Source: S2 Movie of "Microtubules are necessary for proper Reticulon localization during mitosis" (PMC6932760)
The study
The authors film living early Drosophila embryos, in which nuclei divide rapidly and synchronously in a shared cytoplasm, and inject small-molecule inhibitors of the cytoskeleton, mitotic kinases or a motor protein to test what each does to the endoplasmic reticulum (ER) during mitosis.

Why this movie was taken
It is the microtubule-depolymerisation test. The embryo was injected with 5 µM colchicine just before entry into mitosis (the caption says cycle 11; the main text describes this treatment at cycle 10). Green is Rtnl1-GFP, tagged at its own gene and used as a marker of tubular ER. Red is histone H2Av-RFP, marking DNA and used to follow mitotic stage. Single panel, both colours overlaid. Scale bar 5 µm. The printed clock (h:min:s) runs from about 1 s to about 56 min 51 s over 342 frames, about 10 s apart, although the caption says 30 s.

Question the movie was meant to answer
How are Rtnl1-GFP and the chromosomes arranged over time in an embryo injected with colchicine?

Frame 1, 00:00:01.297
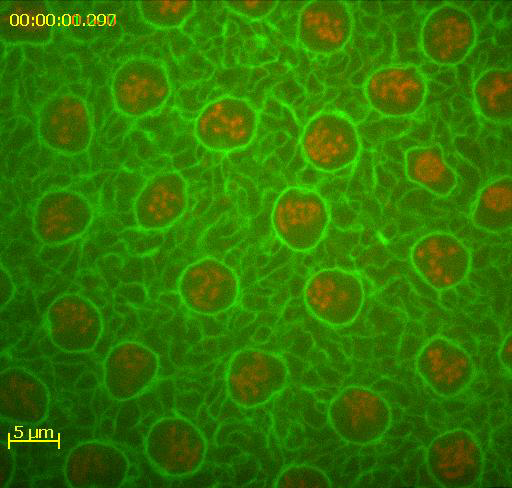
This is the cortex of a syncytial Drosophila embryo, where nuclei share one cytoplasm and divide almost together without cell membranes between them. Each nucleus is wrapped in an envelope continuous with the ER. Rtnl1, a hairpin protein that curves ER membrane, marks the tubules, and H2Av marks the chromatin. In other work on these embryos, centrosomal microtubules build the spindle while ER gathers around it and toward its poles, and the envelope opens mainly near the poles. Colchicine binds free tubulin and blocks its assembly, so the test is whether ER still reorganises, and where, when mitosis begins without microtubule tracks.

The embryo now appears to be in prophase. H2Av-labelled chromatin has condensed into separate clumps and threads, often lying to one side of the nucleus, and Rtnl1-GFP forms a smooth, continuous rim about 5–6 µm across around nearly every nucleus. The round shape suggests nuclei still under tension, but the rim alone cannot show that the envelopes are sealed, because in other embryos Rtnl1-marked membrane also surrounds the spindle space after the envelope opens (PMC6261614). Between nuclei, tubules form a loose, branching network with no consistent pair of bright polar caps. That could reflect lost microtubules or simply an early stage; microtubules are not labelled, so this frame cannot decide. One nucleus is shrunken and angular with compact chromatin, probably already defective.

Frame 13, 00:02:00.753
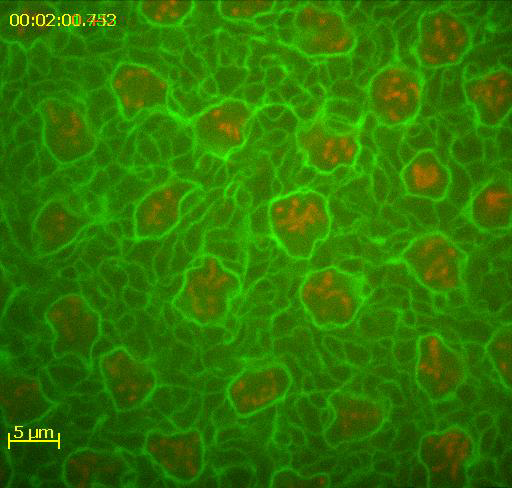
The nuclei are moving from prophase toward prometaphase, and their envelopes are losing tension. H2Av-marked chromatin sharpened first into rods and short threads within about 40 s. From about one minute the smooth Rtnl1-GFP rims became angular and scalloped, and nearly all nuclei are now misshapen. Mitotic kinases probably loosen the lamina and pores, so the nucleus no longer holds itself round. Several corners meet ER tubules, which may be pulling on the softened membrane.

Most rims still look continuous, but a few have weakened or hazy stretches, which could be local opening or envelope tilted through the focal plane. Between nuclei, the ER rearranges continually but stays a branched mesh, with gaps only slightly wider and about as many junctions per length of tubule. It still builds no paired polar caps. That absence is becoming informative, because in uninjected embryos Rtnl1 starts to gather at the poles within about half a minute of envelope opening (PMC4331435). The chromosomes form no metaphase plate, as expected without spindles. The defective nucleus keeps its compact chromatin mass and resolves no threads.

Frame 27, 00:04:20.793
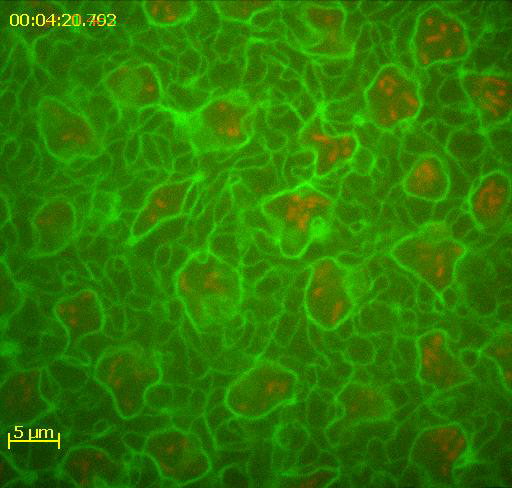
The nuclei are stalling in a prometaphase-like state: the chromosomes stay condensed but unaligned while the surrounding membrane keeps reshaping. H2Av still marks scattered rods and clumps inside Rtnl1-lined outlines, with no plate and no separation. Without spindle attachment, the spindle checkpoint is probably holding mitosis, though a few minutes is too short to prove arrest.

The envelopes have gone from scalloped to deeply lobed. The central nucleus folded inward on one side from about three minutes, and Rtnl1 then gathered in that pocket. A neighbour became notched beneath converging tubules, whose junction brightened later, and another gained a dense patch against one side. These foci are irregular and mostly single, unlike matched polar caps. They may mark centrosomes with residual microtubules, actin-based pulling or simply folded membrane; no label distinguishes these.

Hazy Rtnl1 now covers part of several nuclei, from either ER entering through openings or envelope seen face-on. The compact-chromatin nucleus stays comparatively smooth, so the deformation is not uniform.

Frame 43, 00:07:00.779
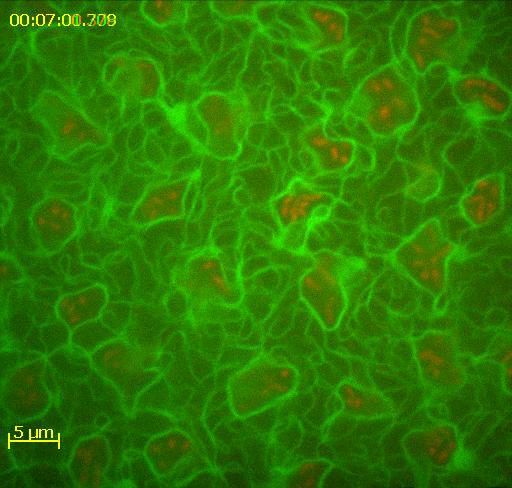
The embryo is holding its prometaphase-like state: chromosomes stay condensed, with no plate or separation, while ER continues to gather and fold around them. Seven minutes without progress fits a checkpoint delay better than before, since these mitoses normally last only a few minutes.

In the central nucleus, the Rtnl1-filled pocket resolved into a small ring within about 30 s. From about six minutes the lobe below it narrowed and filled with Rtnl1, leaving chromosomes crowded into the other part. Membrane has probably folded inward, though ER entry through an opening remains possible. Dense Rtnl1 patches also persist or strengthen on one side of several nuclei. Their stability suggests anchored sites, perhaps inactive centrosomes, yet they still form no matched polar pairs. Most envelope outlines survive, so membrane is not dispersing wholesale.

The compact-chromatin nucleus has become angular and hazy, and its H2Av signal has faded since about five minutes. It is probably sinking from the cortex, as defective nuclei do in other embryos, though chromatin loss or simple defocus is possible.

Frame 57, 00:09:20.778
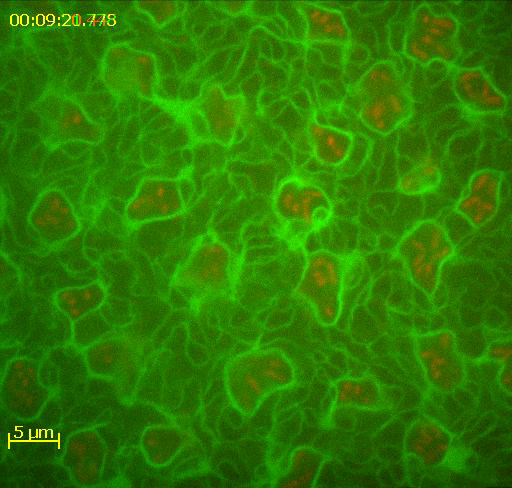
The embryo is still held in a prometaphase-like state, but some envelopes are now tightening around their chromosomes instead of folding further. H2Av still marks separate clumps and threads, with no plate, separation or general decondensation, so this is not clear mitotic exit.

In the central nucleus, the narrow lower lobe collapsed into a dense Rtnl1 mass by about eight minutes, while the chromosome-containing part rounded up. The small ring persists at its edge, favouring a stable membrane fold or vesicle. Rtnl1 also thickened on the opposite side, giving this nucleus two roughly opposed accumulations. They are unequal and not typical of its neighbours, so they are weak evidence for centrosome-linked gathering. A nearby notched nucleus regained a smoother outline, perhaps as membrane drew in or resealed, while others became indented or hazy; their differing timing suggests local forces.

The compact-chromatin nucleus regained a sharp, bright rim by about nine minutes while H2Av stayed faint, which weakens my suggestion that it was sinking.

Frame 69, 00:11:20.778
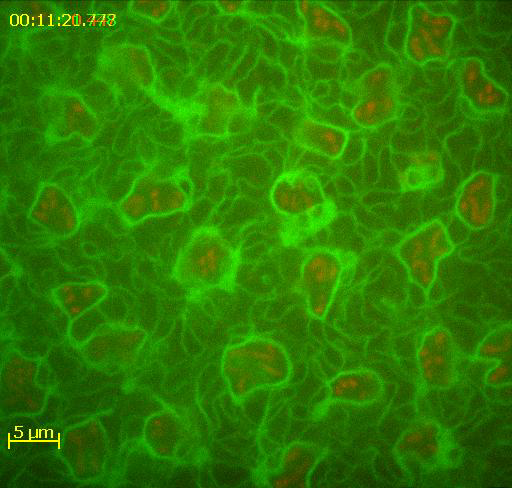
The embryo remains in its prometaphase-like state, and the central nucleus has now separated its chromosomes from most of the membrane folded beside them. The small Rtnl1 ring stretched and merged into the mass outside the nucleus by about 10:20, while a smooth rim came to run between that mass and the H2Av-marked chromatin. The envelope probably pinched off or resealed around the chromosomes, leaving collapsed membrane outside, so the ring was less stable than I suggested. The unequal accumulation on the opposite side persists.

Nearby nuclei still behave individually. One gained a thick Rtnl1 halo with several dense corners, one next to the defective nucleus smoothed into an oval, and another lost a clear rim on one side, through opening or tilt. The defective nucleus's sharp rim was brief: it turned hazy, then formed its own compact Rtnl1 ring beside faint H2Av.

Chromosomes elsewhere stay clumped, without plate or separation, at eleven minutes. This strengthens the arrest reading and shows that membrane can remodel without mitotic progress.

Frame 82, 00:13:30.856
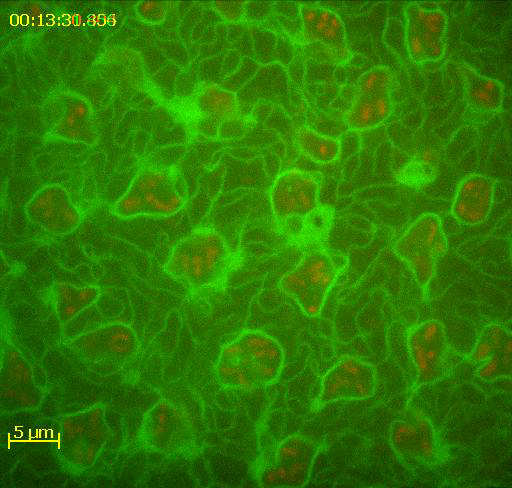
The embryo is still held in mitosis, and several envelopes are relaxing outward around unseparated chromosomes. A large nucleus beyond the wedge-shaped and haloed ones lost its basal notch within about 40 s and rounded up, while hazy Rtnl1 patches appeared among its chromosomes; these could be infolded membrane, ER that entered, or envelope seen face-on. The wedge-shaped nucleus beside the central one broadened gradually instead, and a small loop formed where tubules meet its corner. Neighbours remain angular, so forces still act locally.

In the central nucleus, the outside membrane mass opened into two chromatin-poor compartments, so it was not simply collapsed as I described. The accumulation opposite it thinned into ordinary rim, which further weakens the centrosome-pair idea. The defective nucleus condensed into a compact Rtnl1 body, with faint H2Av displaced beside it.

H2Av has grown more diffuse in a few nuclei, including the central one, but stays clumped in most, so general mitotic exit is not evident.

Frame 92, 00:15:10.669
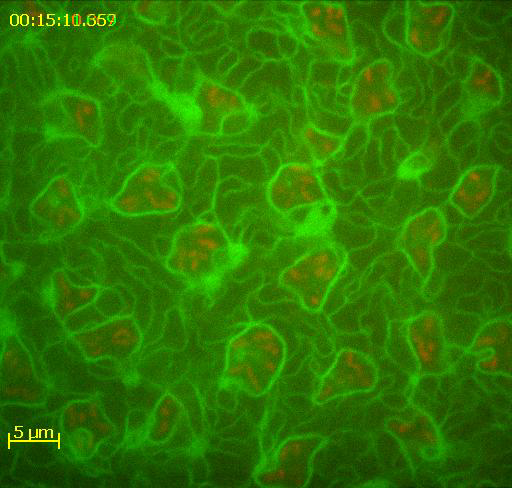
The embryo is still held in mitosis, and its envelopes are being drawn into corners again rather than continuing to relax. The large nucleus beyond the wedge-shaped and haloed ones lost its round shape, elongating toward a corner where Rtnl1 gathered. The oval nucleus next to the defective one became a diamond, and the small nucleus above the central one was drawn to a bright point where tubules meet. Tubule tension probably contributes, though cortical actin could too.

The haloed nucleus cleared most of its halo into two dense patches; the stronger one now bears several short tubules, like a small aster. An inactive centrosome could anchor it, but no centrosome label tests this. Elsewhere, one nucleus deepened its infold into a Rtnl1-lined hook, and another acquired an internal ring, both favouring inward folding of intact membrane.

H2Av resolved again into clumps and threads in the central and neighbouring nuclei, so the diffuseness I noted earlier was probably focus, not decondensation. The membrane compartments outside the central nucleus persist, fluctuating in shape.

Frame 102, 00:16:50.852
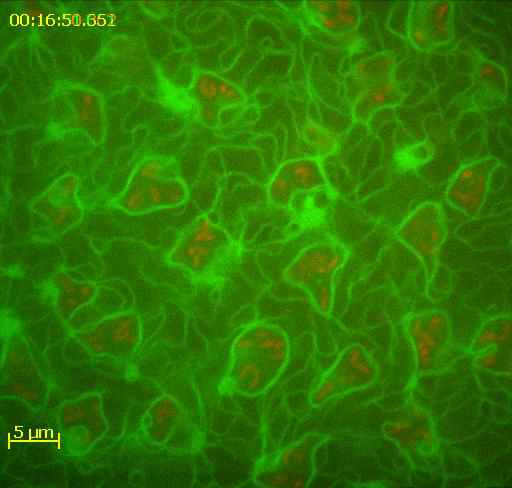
The embryo is still held in mitosis, and local forces keep folding and stretching envelopes around unaligned, unseparated chromosomes. In the central nucleus, the outside compartments pressed back against the chromosome-containing part from about 15:40. Their Rtnl1 boundary now domes into its base, and H2Av chromatin is confined to an arched space above it. The rim between them persists, so this looks like indentation rather than re-fusion.

The wedge-shaped nucleus beside the compartments stretched into a narrow tail, and a tailed nucleus near the defective one gained a new corner where tubules converge, again suggesting tubule tension. The small nucleus above the central one lost its sharp rim and most of its H2Av by about 16:00, probably by sinking or tilting, since its neighbours stay sharp.

The haloed nucleus's strongest patch shrank while a few tubules still meet there, weakening my idea of a stable, centrosome-anchored aster. The Rtnl1-lined hook opened into a broad, hazy indentation, while the internal ring persists in its nucleus, so these folds differ in how long they last.

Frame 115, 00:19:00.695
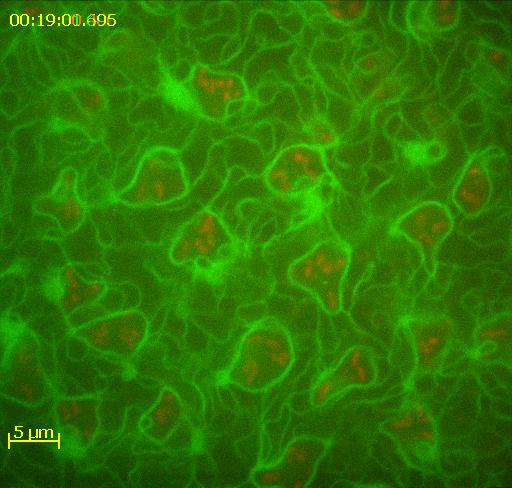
The embryo is still held in mitosis, and several deformed envelopes are relaxing around their unseparated chromosomes. In the central nucleus, the two outside compartments reduced to one by about 18:00. That one then shrank to a small hole in a dense Rtnl1 mass with tubules attached, while the domed base flattened and bulged back out. H2Av clumps now spread through a rounder space, supporting indentation that reversed as the compartments emptied, perhaps into the surrounding ER.

The wedge-shaped nucleus kept its tail, now only a little wider, and the tailed nucleus near the defective one rounded its body while keeping its corner and a narrow tail, so pulling has eased only locally. The haloed nucleus opened small chromatin-poor loops within its basal Rtnl1 patch from about 18:40, showing that these patches contain remodelling membrane and are not fixed caps.

The small nucleus above the central one shows H2Av again, so its earlier fading was not chromatin loss. One nucleus farther above lost its clear outline by about 17:30, and others along that side also faded, so sinking or focal tilt is likelier than synchronous envelope breakdown.

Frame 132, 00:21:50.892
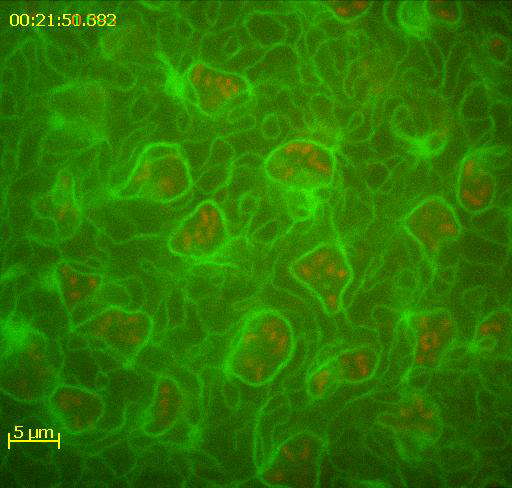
The embryo is still held in mitosis, with unaligned, unseparated H2Av clumps at almost 22 minutes, but Rtnl1-rich membrane stored beside several nuclei is spreading back into the network. The haloed nucleus lost the loops in its basal patch by about 19:30; the patch then frayed into tubules and a thin strip while its rim smoothed. The central nucleus's outside mass also thinned, with a small loop opening in it by about 21:20, as the nucleus widened. This supports my guess that such accumulations drain into surrounding ER.

The large nucleus below the wedge-shaped one lost its corner patch late and became oval, and the tailed nucleus near the defective one shortened its tail, so local pulling has probably eased. Deformation continues elsewhere: one elongated nucleus narrowed between two chromosome-containing lobes, which is constriction without spindle-driven segregation, and a nucleus beside the haloed one gained an internal Rtnl1 arc from about 20:20, probably an infold.

The defective nucleus's compact body opened into a tubule-bearing crescent by about 19:30, so that condensation was also reversible.

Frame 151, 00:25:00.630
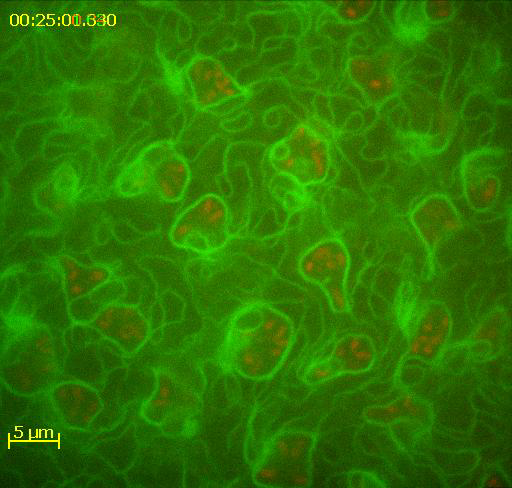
The embryo is still held in mitosis, and its envelopes are forming new internal membrane folds around unaligned, unseparated H2Av clumps. The haloed nucleus gained a small Rtnl1-lined ring at its base by about 22:20, just where its outside strip had lain; the ring widened and pushed chromatin aside as the strip disappeared. Similar chromatin-poor rings appeared in the central nucleus and the large oval one over the next minute or two. Because they abut the rim, they are probably infoldings seen in cross-section, though sealed vesicles are possible.

The nucleus beside the haloed one, which had gained the internal arc and is now comma-shaped, was partitioned too, with its main chromatin mass confined to a rounded lobe beside a Rtnl1-rich tail. The wedge-shaped nucleus narrowed into a keyhole that still holds chromatin, so constriction continues.

The central nucleus's outside mass refilled after its first loop and reopened more widely from about 24:30, so my draining idea was too simple: this membrane can thin and refill. A nucleus farther above regained its outline and H2Av, supporting focal movement rather than envelope loss.

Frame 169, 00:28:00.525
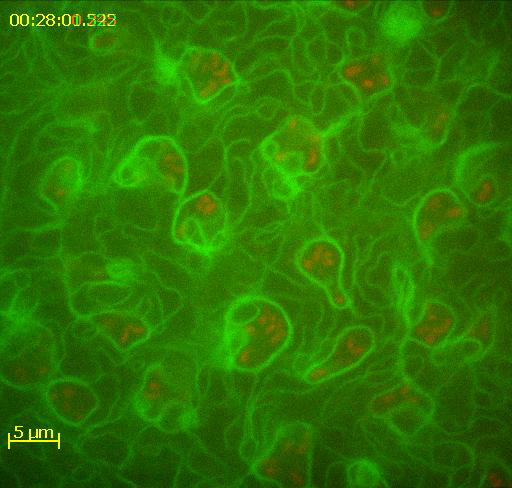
The embryo is still held in mitosis at 28 minutes, with unaligned, unseparated H2Av clumps, while infolds take up more nuclear space. The haloed nucleus's basal ring rose into a tall Rtnl1-lined loop, crowding most chromatin against the opposite side. The central nucleus gained a second internal ring from about 25:30, beside its outside compartment. Both lie next to Rtnl1-rich membrane outside the rim, suggesting that stored ER feeds the folds or that local force pushes them in.

Constriction is reversible: the two-lobed elongated nucleus opened its waist into a smooth club by about 27:30, with chromatin still at both ends. The keyhole nucleus, however, keeps its neck. The comma-shaped nucleus lost the clear inner boundary around its chromatin from about 26:00 and extended a corner that met the haloed nucleus's rim by about 27:00, while its tail resolved a small ring. That boundary was probably a fold, so "partitioned" was too strong.

A thick Rtnl1 strand also grew from the central nucleus's corner after 27:00, probably bundled tubules under tension.

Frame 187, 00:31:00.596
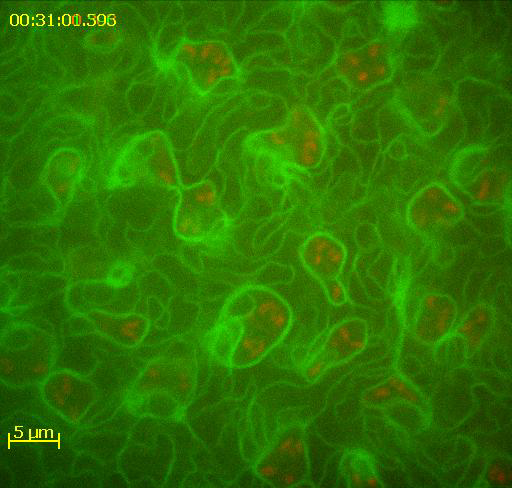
The embryo is still held in mitosis at 31 minutes, with H2Av clumps unaligned and unseparated, but its infolds are turning over while some envelopes squeeze into lobes. The haloed nucleus's tall loop slumped by about 29:30 and was gone by 31:00. H2Av now spreads faintly into the space it occupied, so this was probably a reversible infold rather than a stable sealed vesicle. The central nucleus's rings gave way to one broad Rtnl1-rich fold trailing tubules, crowding most of its chromosomes to the far side, and its thick strand thinned to ordinary tubules, so any bundling was temporary.

The keyhole nucleus tightened its neck after about 30:30, leaving a small chromatin-containing bulb. It resembles a forming micronucleus, but separation is not resolved. The club-shaped nucleus constricted again. The large oval nucleus opened a second chromatin-poor compartment from about 30:00, where its outside patch had been dense.

The comma-shaped and haloed nuclei stay joined at one sharp, shared corner, which probably transmits tension between their envelopes. A Rtnl1 boundary still crosses the corner, so fusion is not shown.

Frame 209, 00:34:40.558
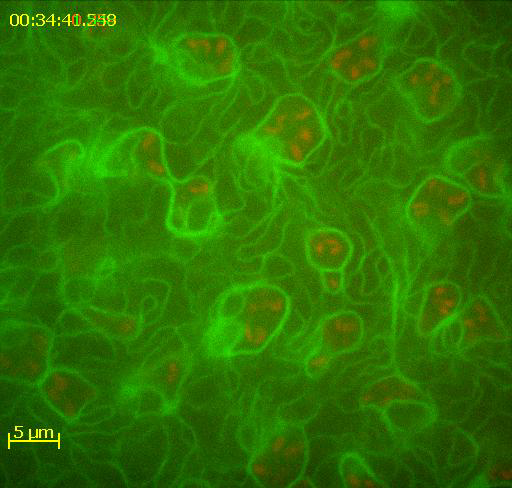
The embryo is still held in mitosis at almost 35 minutes, with H2Av clumps unaligned and unseparated, while envelopes keep folding and partitioning around them. The haloed nucleus formed another basal loop by 31:40, next to the Rtnl1 patch on its rim. The loop widened, and a second, narrower chamber appeared beside it; the basal H2Av faded, leaving chromatin mainly near the shared corner. Infolding therefore recurs at this site, probably because membrane supply or force is concentrated there.

The central nucleus did the reverse: its broad fold withdrew, leaving an outside Rtnl1 mass with attached tubules, and its chromosomes spread through a rounder space.

From about 32:50 the keyhole nucleus's neck closed to a Rtnl1-lined boundary between the rounded body and its chromatin-containing bulb. This strengthens the micronucleus reading, though a fine connection could remain. The club-shaped nucleus is also pinching around a small chromatin lobe. Such unequal partitioning is not chromosome segregation, since no spindle-like alignment precedes it.

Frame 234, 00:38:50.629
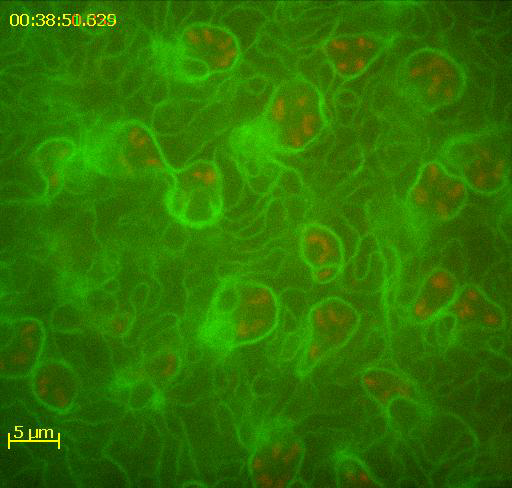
The embryo is still held in mitosis at almost 39 minutes, with unaligned, unseparated H2Av clumps, and its constrictions are proving unequal in how lasting they are. The club-shaped nucleus reopened its waist by about 36:40 and became a smooth teardrop, with chromatin reaching into the tip, so its pinching was not a step toward partition. The keyhole nucleus instead kept the Rtnl1 boundary around its small chromatin-containing bulb, even as the neck shortened and the bulb flattened against the body from about 37:30. That supports a separate or nearly separate micronucleus, perhaps pushed back as tubule tension eased.

The haloed nucleus kept both basal chambers while its basal rim thickened, so these infolds are longer-lived than its first loop. In the large oval nucleus, a ring opened inside the basal patch near 36:00 and refilled within about 90 s, while the upper chamber persisted.

Force remains local: one nucleus above the central one was drawn into a triangle by about 38:20, its corner continuous with tubules, while others rounded up.

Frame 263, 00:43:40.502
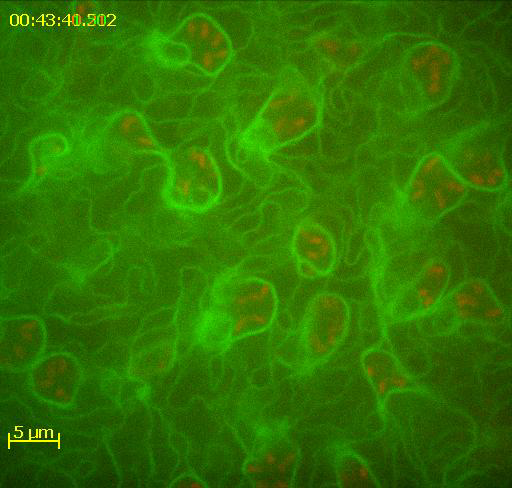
The embryo is still held in mitosis at almost 44 minutes, with H2Av clumps unaligned and unseparated, and even its longer-lived infolds are proving reversible. The haloed nucleus's two basal chambers narrowed from about 41:20, left a small ring near 42:50, and were mostly gone by 43:40. H2Av now reaches the base again, so the chambers had displaced chromatin rather than destroyed it.

The keyhole nucleus's bulb flattened further, and its Rtnl1 boundary shrank to a small corner pocket by the end. This weakens my micronucleus reading: the bulb may have remained connected and been reabsorbed, though it could have turned out of focus.

The central nucleus's outside mass opened into a ring by 42:50 and refilled within a minute, while its envelope became straight-sided and angular, probably under renewed tension. Meanwhile the club-shaped nucleus lost its tapered tip and became oval, and the triangular nucleus's outline blurred, probably through focal movement. Pulling and relaxation therefore remain unsynchronised between neighbours.

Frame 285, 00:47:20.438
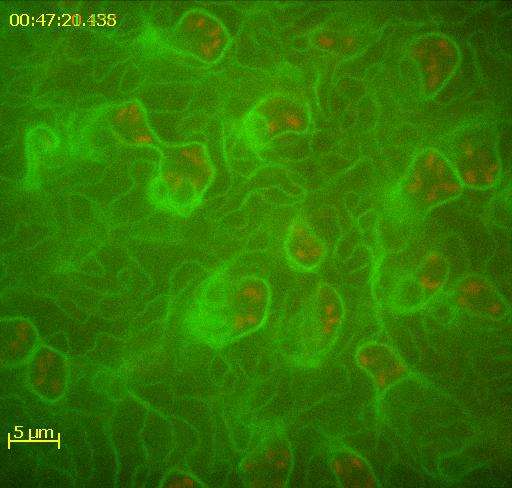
The embryo is still held in mitosis at 47 minutes, with H2Av clumps unaligned and unseparated, while membrane chambers form beside some nuclei as others empty. The haloed nucleus rebuilt its basal infolds: its rim thickened by about 46:10, then several small Rtnl1-lined rings opened there, with most chromatin lying above them. Infolding has returned to the same side, which favours a persistent local source of membrane or force. The central nucleus's outside mass reopened into a ring by about 44:50, and its straight-sided envelope shortened into a bean with an indented base, so the earlier tension has probably eased.

The club-shaped nucleus is now mostly a crescent of chromatin beside hazy, chromatin-poor membrane, from infolding or tilt. A nucleus farther above lost its long-standing side chamber after about 46:10.

The keyhole nucleus's corner pocket disappeared by the end, leaving a teardrop. This favours reabsorption over a lasting micronucleus, though focal loss remains possible.

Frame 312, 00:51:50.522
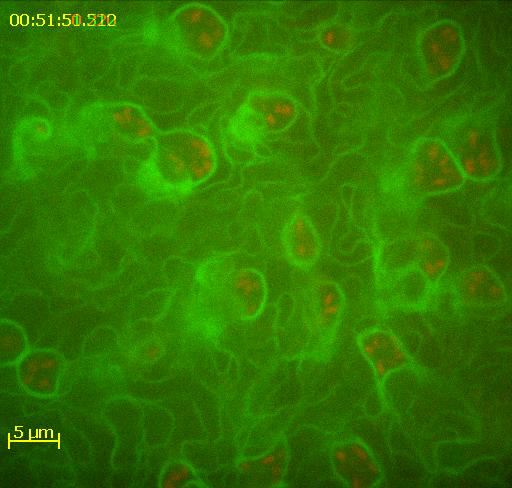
The embryo is still held in mitosis at almost 52 minutes, with H2Av clumps unaligned and unseparated, while several nuclei are emptying their chromatin-poor compartments and rounding up. The haloed nucleus's basal rings were clear until 48:50 but gone by 49:40. A thick Rtnl1 cap remained outside the smoothed base, so the membrane probably returned to a local store, which supports my idea of a persistent source at that site.

The large oval nucleus lost most of its chromatin-poor side: by 50:20 its chromosomes sat in a smaller, round compartment beside a broad, hazy Rtnl1 mass, which later gained dense ends. Its envelope probably tightened around the chromatin, though tilt could exaggerate this. The central nucleus lost its indented base by 48:00 and became oval, with dense membrane still beside it.

Elsewhere, a nucleus with a side chamber gained thick Rtnl1 around that chamber late, where it abuts the neighbouring ER strand. A faint H2Av spot in a hazy Rtnl1 ring also appeared in the open cytoplasm, probably a deeper nucleus entering focus.

